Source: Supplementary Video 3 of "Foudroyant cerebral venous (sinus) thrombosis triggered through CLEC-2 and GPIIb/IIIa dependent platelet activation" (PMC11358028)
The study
The authors inject mice intravenously with different forms of INU1, an antibody against the platelet receptor CLEC-2 (whole IgG or monovalent fab fragment), or with vehicle, and examine what platelets do in the brain's venous system and elsewhere.

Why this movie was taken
It is the vehicle-injected condition of an intravital series; companion movies show INU1-fab and INU1-IgG. An anaesthetised living mouse has a cranial window over the superior sagittal sinus, filmed with an upright confocal microscope and a 10x objective. Green: platelets (Alexa 488 anti-GPIX derivative). Magenta: vasculature, with the lumen labelled by Alexa 546 BSA and the endothelium by Alexa 546 anti-CD105. Single panel, opening with a title card. The printed clock is time post injection; the last frame reads 39:50 min. The frame interval is not stated. Scale bar 100 µm. The mouse strain is not given for this movie.

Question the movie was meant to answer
After vehicle injection, what do the platelet signal and blood flow in and around the superior sagittal sinus look like over time, and do they change?

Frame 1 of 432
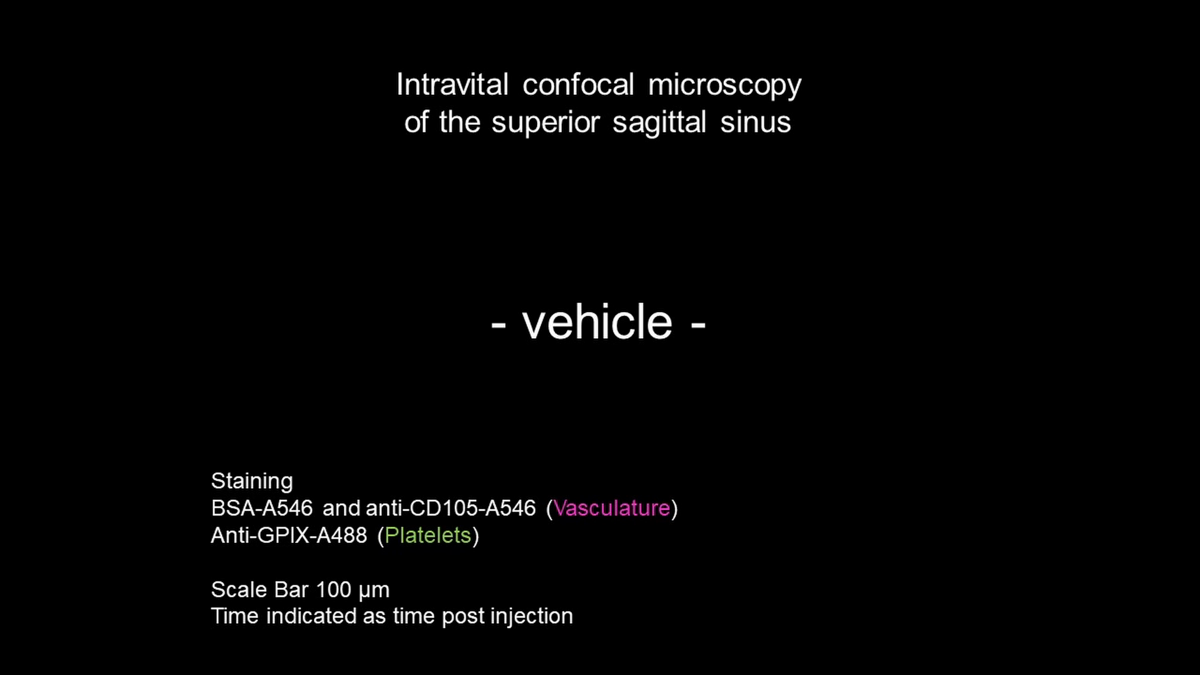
The superior sagittal sinus is the large midline vein within the dura that collects blood from bridging veins of the cortical surface and carries it toward the back of the head. Its endothelium, marked by anti-CD105, encloses plasma marked by labelled BSA. Platelets, marked through GPIX, a subunit of the GPIb-IX-V receptor for von Willebrand factor, normally circulate singly as small discs, kept quiescent by intact endothelium that releases nitric oxide and prostacyclin. Since GPIX sits on resting and activated platelets alike, its signal reports where platelets are, not whether they are activated. Moving platelets should give a faint haze or short streaks, while adherent or aggregated ones should persist as bright, stationary patches.

The series probes CLEC-2, which signals through Syk and PLCγ2 when clustered, classically by podoplanin, a ligand normally kept away from flowing blood. INU1 IgG can bridge receptors through its two arms, whereas the fab has one binding site. Vehicle supplies neither, so this mouse tests whether anaesthesia, the window, the labels or laser light alone disturb platelets or flow.

This frame is only the title card, so the state of the vessel, its platelets and its flow is not yet visible. Unobstructed flow without platelet build-up is the expectation, still to be tested.

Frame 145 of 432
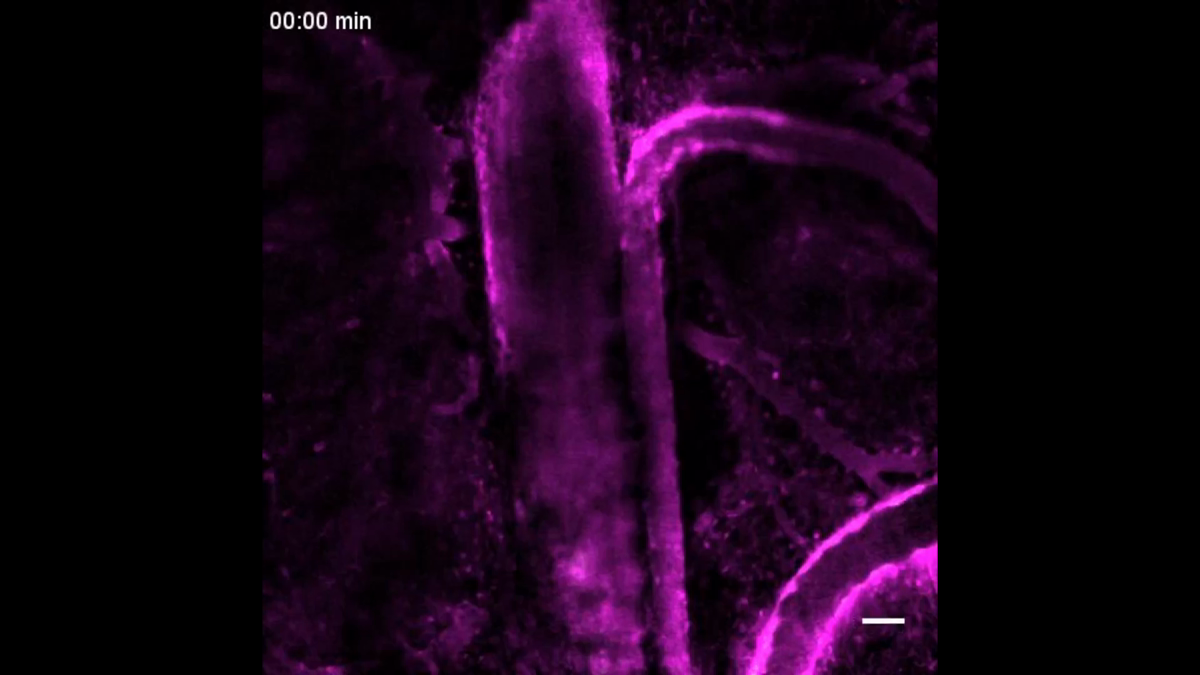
At the printed zero time, the superior sagittal sinus is an open channel roughly 300 to 350 µm wide, and its platelets form no obvious deposit along the endothelium or where a curved vein meets the narrower vessel beside the sinus, a junction where disturbed flow might favour adhesion. One stationary-looking patch about 50 µm across in the lower sinus is paler than equally bright vascular label, so it probably carries some platelet-channel signal or autofluorescence. Being there at time zero, it cannot be a response that built up during filming. The haze I expected from circulating platelets is not evident. Single discs are only a few micrometres across and probably move too fast to register at this magnification and display setting, so missing signal does not mean missing platelets.

Endothelium outlines the sinus and the large curved veins strongly, while labelled plasma fills the narrower vessel more evenly. The dim sinus core probably reflects red cells, which exclude the albumin label and absorb light, together with the depth of the optical section. Smooth vessel outlines suggest an undamaged preparation, but one frame cannot show flow speed or direction. This is the baseline for later comparison.

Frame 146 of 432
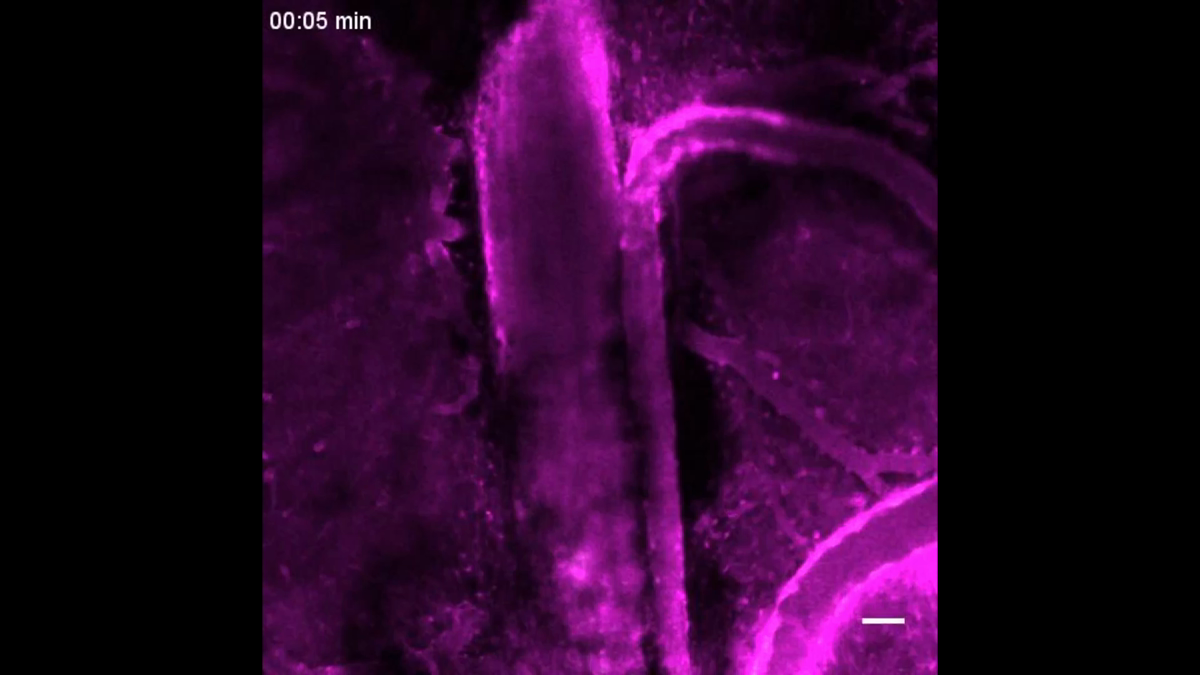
Over these few seconds the platelets form no new deposit: no GPIX signal appears on the sinus wall or at the junction with the curved vein, and the pale patch in the lower sinus stays where it was. The vessels also keep their calibre and course, so neither constriction nor dilation is evident.

The vascular channel steps up almost everywhere at once. The sinus core and the lumen of the large curved vein gain most in proportion, the lower sinus and the narrow vessel rise too, and the tissue on both sides gains a smooth haze. More labelled albumin arriving in the plasma should brighten the well-filled narrow vessel at least as much as the tissue, yet the tissue gains more. Leakage could not spread through both sides of the sinus within seconds. A shift in focus should change which fine structures are sharp, but the same puncta and wall details remain. A change in detection or background level is therefore the likeliest cause, and this step should not be read as physiology. The dim core at time zero was probably exaggerated by the same setting, so it says little about red-cell packing.

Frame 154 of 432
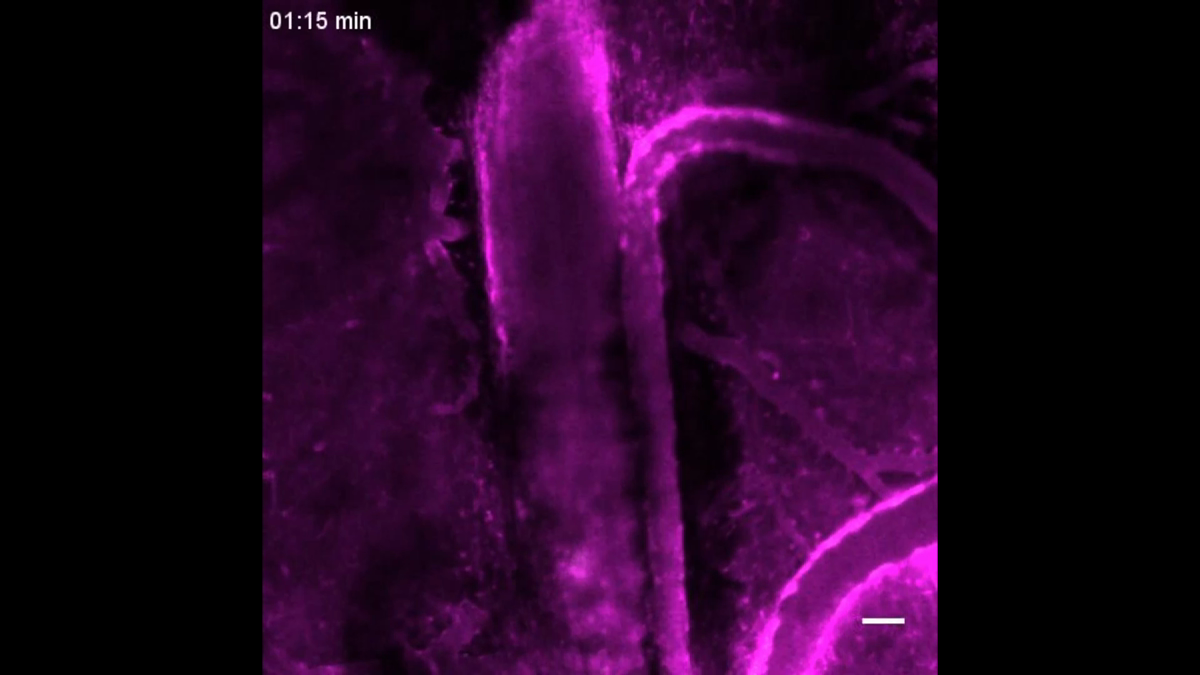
Seventy seconds on, the platelets have still built no deposit: no GPIX signal appears on the sinus wall or at the vein junction, and the pale patch in the lower sinus has not grown. In injured vessels elsewhere, platelets can begin adhering within seconds, so this fits an endothelium that the window and laser have not grossly damaged, although slower thrombosis is not excluded. The sinus and its neighbouring veins also keep their calibre, with no sign of collapse, distension or constriction.

The earlier step in vascular signal does not reverse; sinus, narrow vessel and tissue instead decline slowly together by about a tenth, as bleaching under continued illumination would do. The strongest vein walls look unchanged partly because they are saturated. Beside the narrow vessel the punctate tissue fades locally and its dark gap lengthens toward the large curved vein, which bleaching alone would not do, so the tissue is probably also moving slightly through the optical section. Leaking albumin should accumulate outside the vessels rather than recede. No cells can be followed between frames, so flow speed is still unmeasured.

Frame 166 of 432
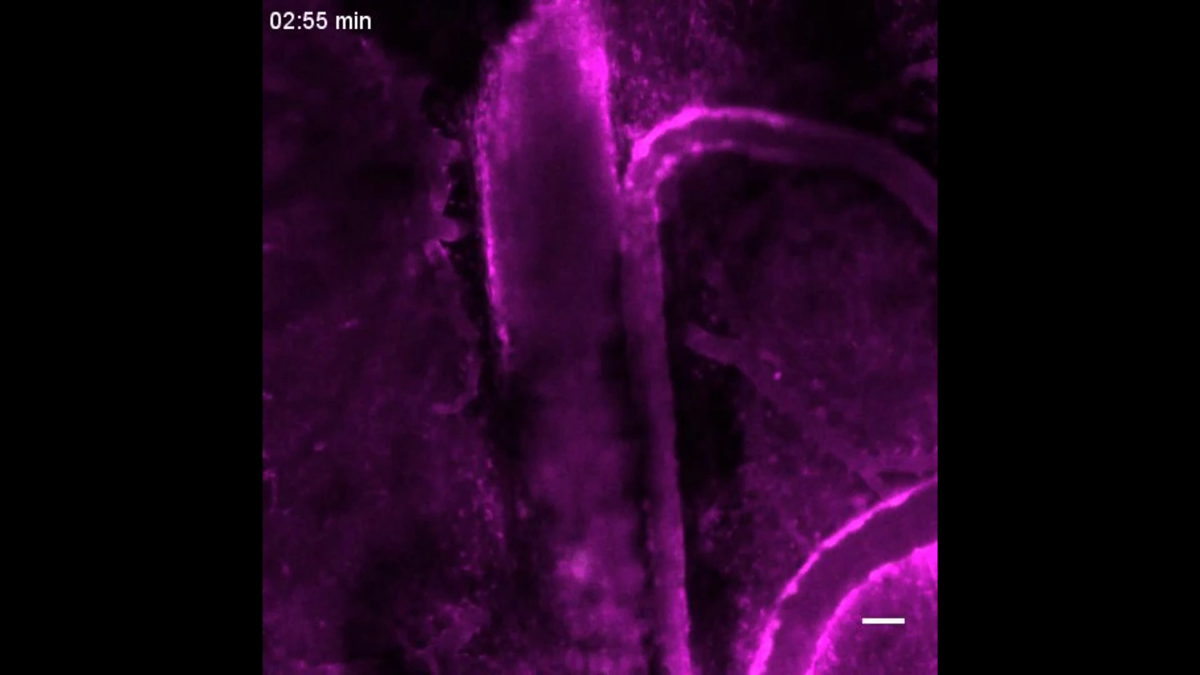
The platelets build no new deposit nearly three minutes after vehicle: no GPIX signal appears on the sinus wall or at the vein junction, and the pale patch in the lower sinus does not enlarge. The sinus and large veins keep their calibre, so nothing suggests that their drainage is becoming obstructed, although flow itself remains unmeasured.

The thin branching vessel between the narrow vessel and the large curved vein gradually loses signal along its middle, while its end nearer the sinus remains visible. The dark gap beside the narrow vessel widens outward, and the surrounding tissue and lower sinus also dim. Slow tissue drift, carrying parts of this vessel out of the optical section, is the likeliest cause of the local changes. Reduced filling or more tightly packed red cells could dim the vessel's lumen but would not readily explain the wider fading. Bleaching probably contributes too, since the vein walls that are not saturated have begun to dim. The continued decline outside the vessels gives no support to albumin leakage.

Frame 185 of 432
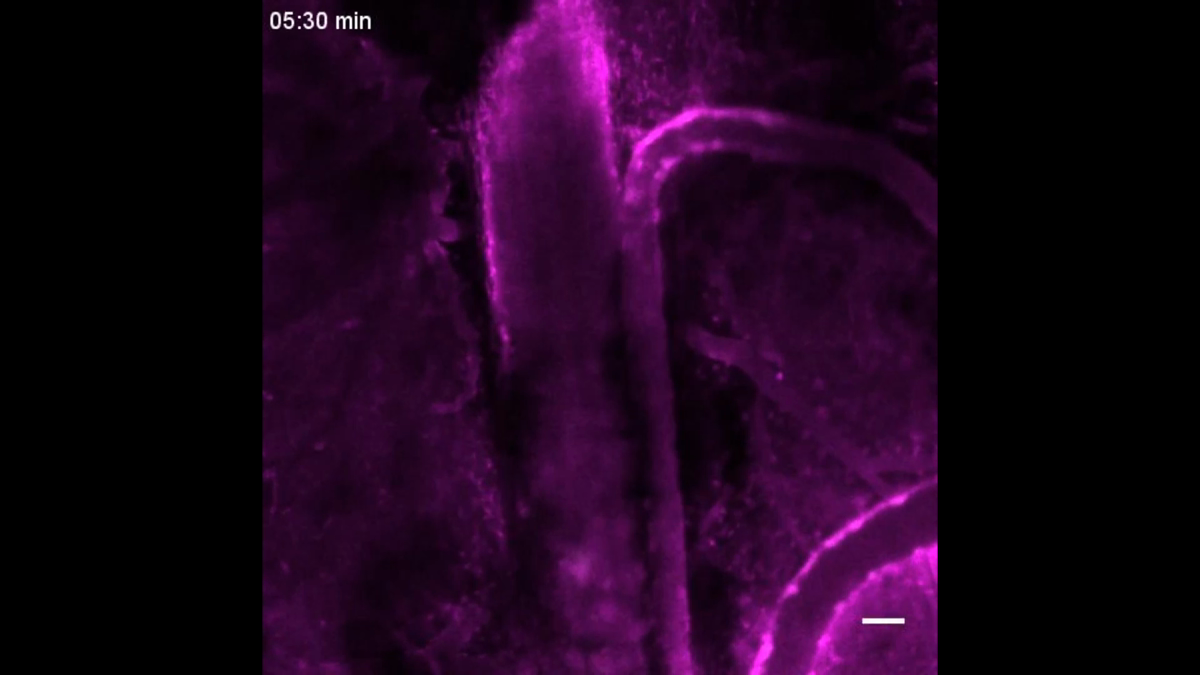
The platelets have built no new deposit five and a half minutes after vehicle: no GPIX signal appears on the sinus wall or at the vein junction, and the pale patch in the lower sinus keeps its size. The sinus and large veins keep their calibre, and labelled plasma still fills the narrow vessel along its visible length. Nothing suggests an obstruction forming, though flow remains unmeasured.

The narrow vessel, vein walls and much of the tissue dim further, but the dark gap begins to fill from the side next to the narrow vessel. Small punctate structures there brighten and sharpen, leaving the darkest strip at the gap's far edge. Bleaching alone would not bring new detail into view, so slow tissue drift through the optical section remains the better explanation. The thin branching vessel fits this too: its middle is still faintly traceable and its sinus-side end stays clear, which argues against a progressive blockage. Plasma clearance probably contributes little, since albumin normally circulates for many hours, and the tissue shows no general haze.

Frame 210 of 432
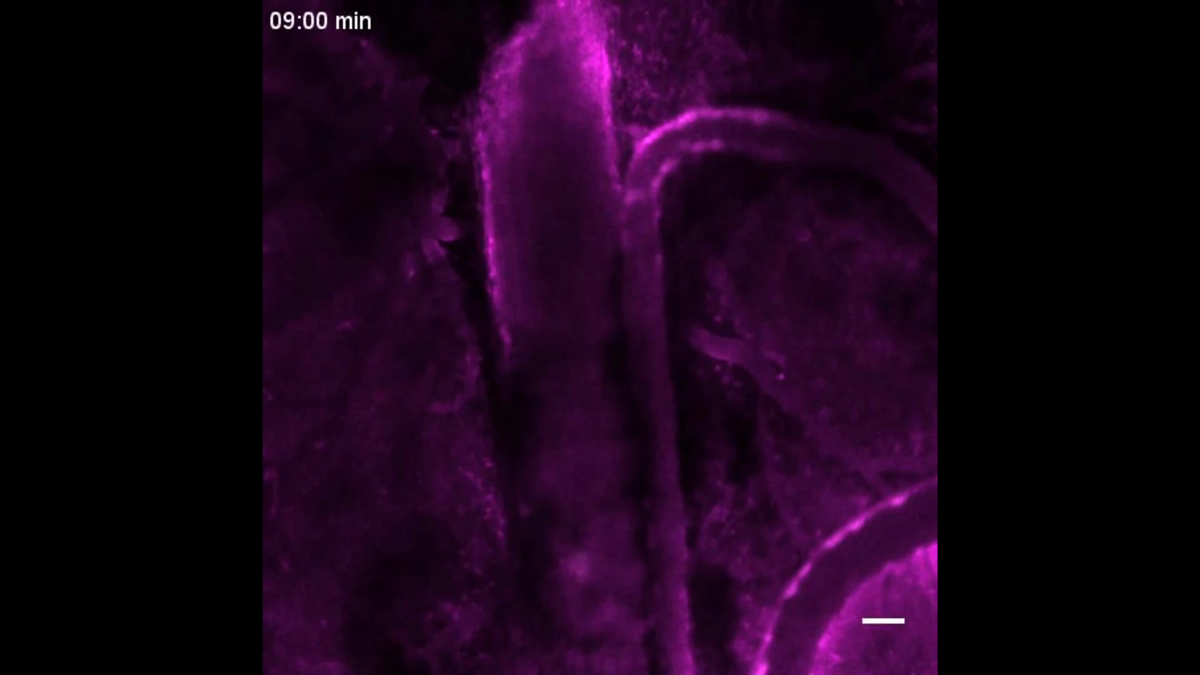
The platelets remain quiescent as far as this view can show: nine minutes after vehicle, no new GPIX-marked deposit has formed in the sinus, on its wall or at the vein junction, and the pale patch in the lower sinus has not enlarged. In other work, clustering CLEC-2 aggregates platelets after a lag of up to minutes, so this longer quiet period tells us more than the first few frames did. It is still a negative result, since no undoubted platelet signal has appeared here to show how small a deposit could be detected.

The sinus, narrow vessel and large veins keep their calibre. Their plasma signal and the labelled endothelium of the curved veins each lose roughly a tenth to a fifth, continuing a decline already under way. Bleaching fits this shared loss. The tissue inside the upper curved vein barely changes, while the dark gap beside the narrow vessel goes on filling with punctate structure, so tissue drift is acting as well. A clot should leave a local filling defect, which no vessel shows, and the thin branching vessel stays faintly traceable. Flow itself remains unmeasured.

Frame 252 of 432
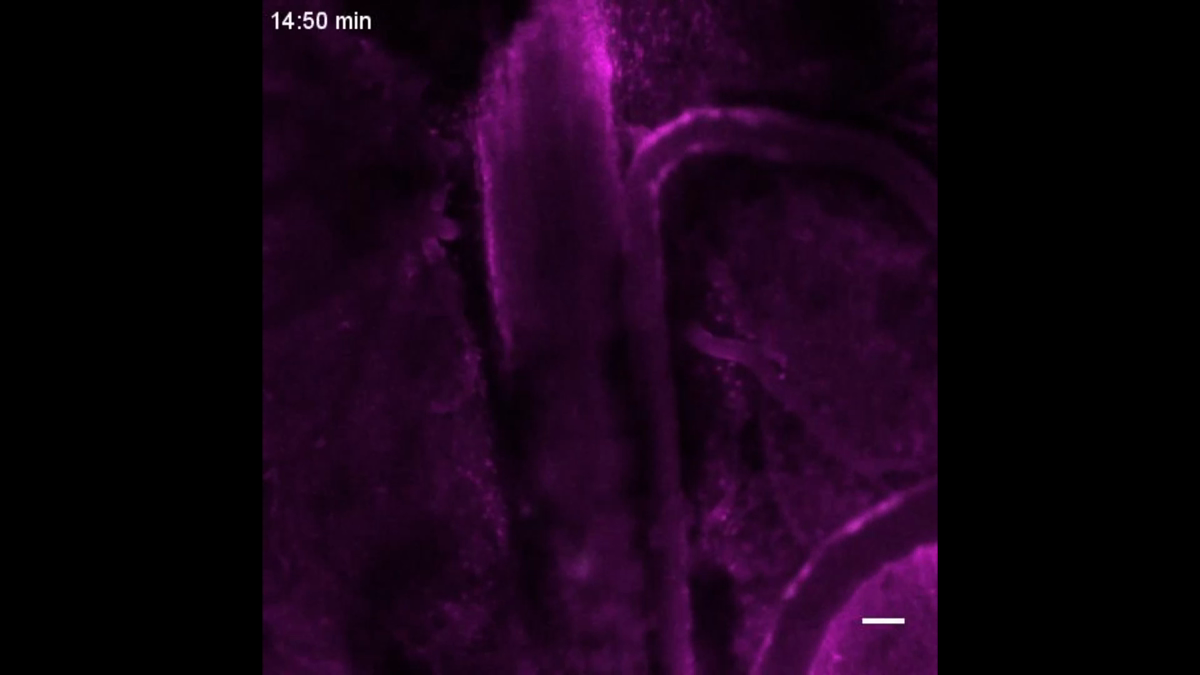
The platelets have built no new deposit almost fifteen minutes after vehicle: no GPIX signal appears on the sinus wall or at the vein junction, and the pale patch in the lower sinus stays the same size. This extends the evidence that anaesthesia, the window and continued illumination have not provoked visible thrombosis, although small or brief platelet adhesion could be missed.

At the junction, a short bright band across the mouth of the curved vein fades by about twelve minutes, leaving its lumen looking continuous with the narrow vessel. The band was probably a fold or oblique edge of CD105-labelled endothelium that slipped out of the optical section, rather than an obstruction that cleared, because both vessels keep their calibre and the narrow vessel was already filled with labelled plasma. Beside the narrow vessel the dark gap now fills across to its far edge, and a thin vessel-like line comes into view there, running down toward the large curved vein. A structure appearing as another disappears points to drift in depth. Endothelial and plasma signals also keep fading, consistent with bleaching. The upper sinus lumen shows faint lengthwise bands, possibly layered blood streams, but they do not establish flow or its speed.

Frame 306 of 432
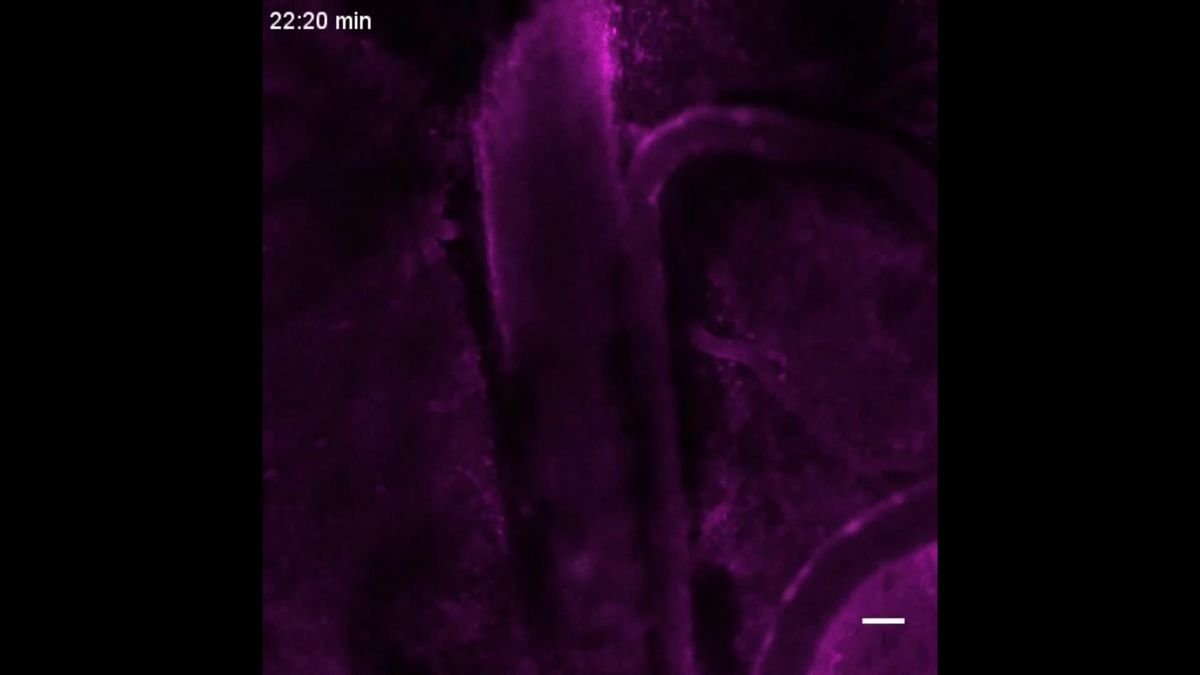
The platelets still build no new deposit more than twenty-two minutes after vehicle: no GPIX signal appears on the sinus wall or at the vein junction, and the pale patch in the lower sinus keeps its size. The sinus and large veins keep their calibre, so no obstruction or back-pressure distension is evident.

The upper sinus keeps a brighter margin tens of micrometres wide around a dim core, while the lengthwise bands inside it become less distinct. That margin is too broad to be only the cell-poor plasma layer at a vessel wall, usually a few micrometres thick. It more likely reflects light absorption by red cells and how the optical section cuts the sinus, perhaps with separate inflow streams contributing. Its persistence shows a stable pattern, not measured flow.

The endothelium of the curved veins loses a further quarter to a third of its signal, more than the fifth lost from the plasma in the lumens and the narrow vessel. Bleaching of dye fixed to the wall, while circulating albumin is replenished, could explain the difference, although slight drift of the walls could too. The tissue gains no general haze, so albumin leakage remains undetected.

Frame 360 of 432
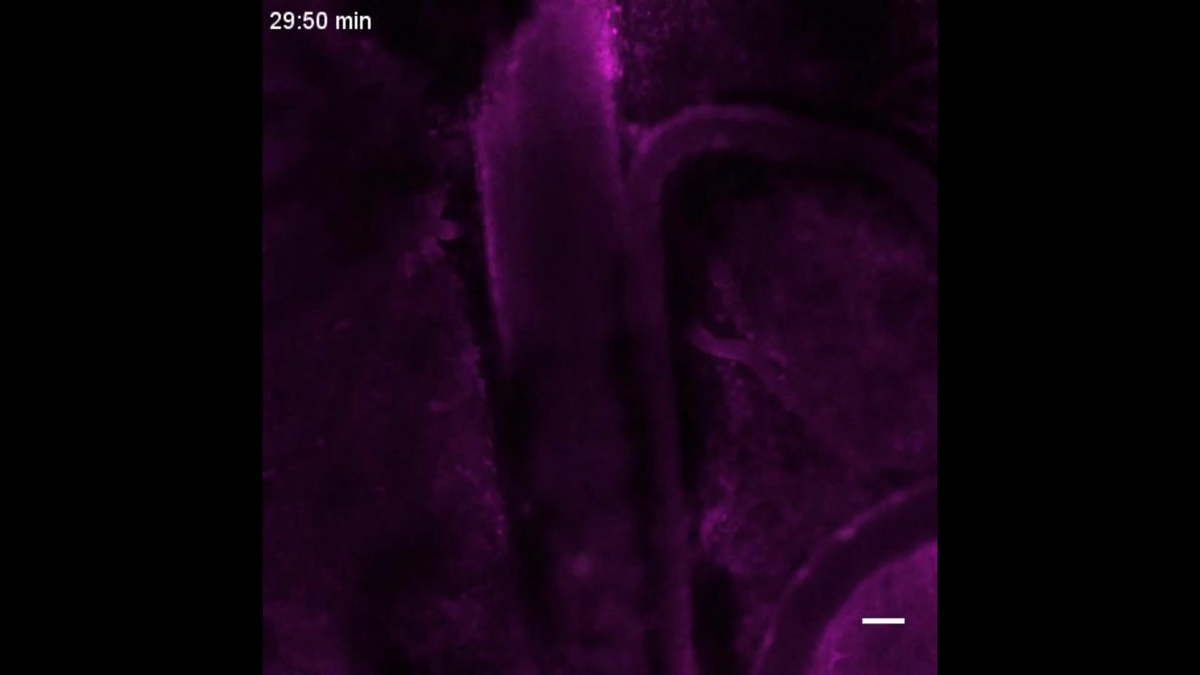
The platelets form no new deposit by half an hour after vehicle: no GPIX signal appears on the sinus wall or at the vein junction, where slower, disturbed flow could have favoured build-up, and the pale patch in the lower sinus is unchanged in size. The sinus, narrow vessel and curved veins keep their calibre, so there is no sign of obstruction distending the veins upstream.

The clearest local change lies in the endothelium at the inner bend of the curved vein, where a small bright point fades within about two and a half minutes and does not return; a second bright spot, on the same vein's outer wall, fades later. They carried the vascular label, not GPIX, so they were probably obliquely cut edges of CD105-labelled wall leaving the optical section, like the earlier band at this junction, rather than platelet clumps breaking away. The outer wall as a whole dims more gradually, consistent with continued bleaching and drift.

Labelled albumin does not yet accumulate around the vessels: the tissue beside the sinus holds a level signal, so the barrier shows no detectable leak. Blood flow remains unmeasured.

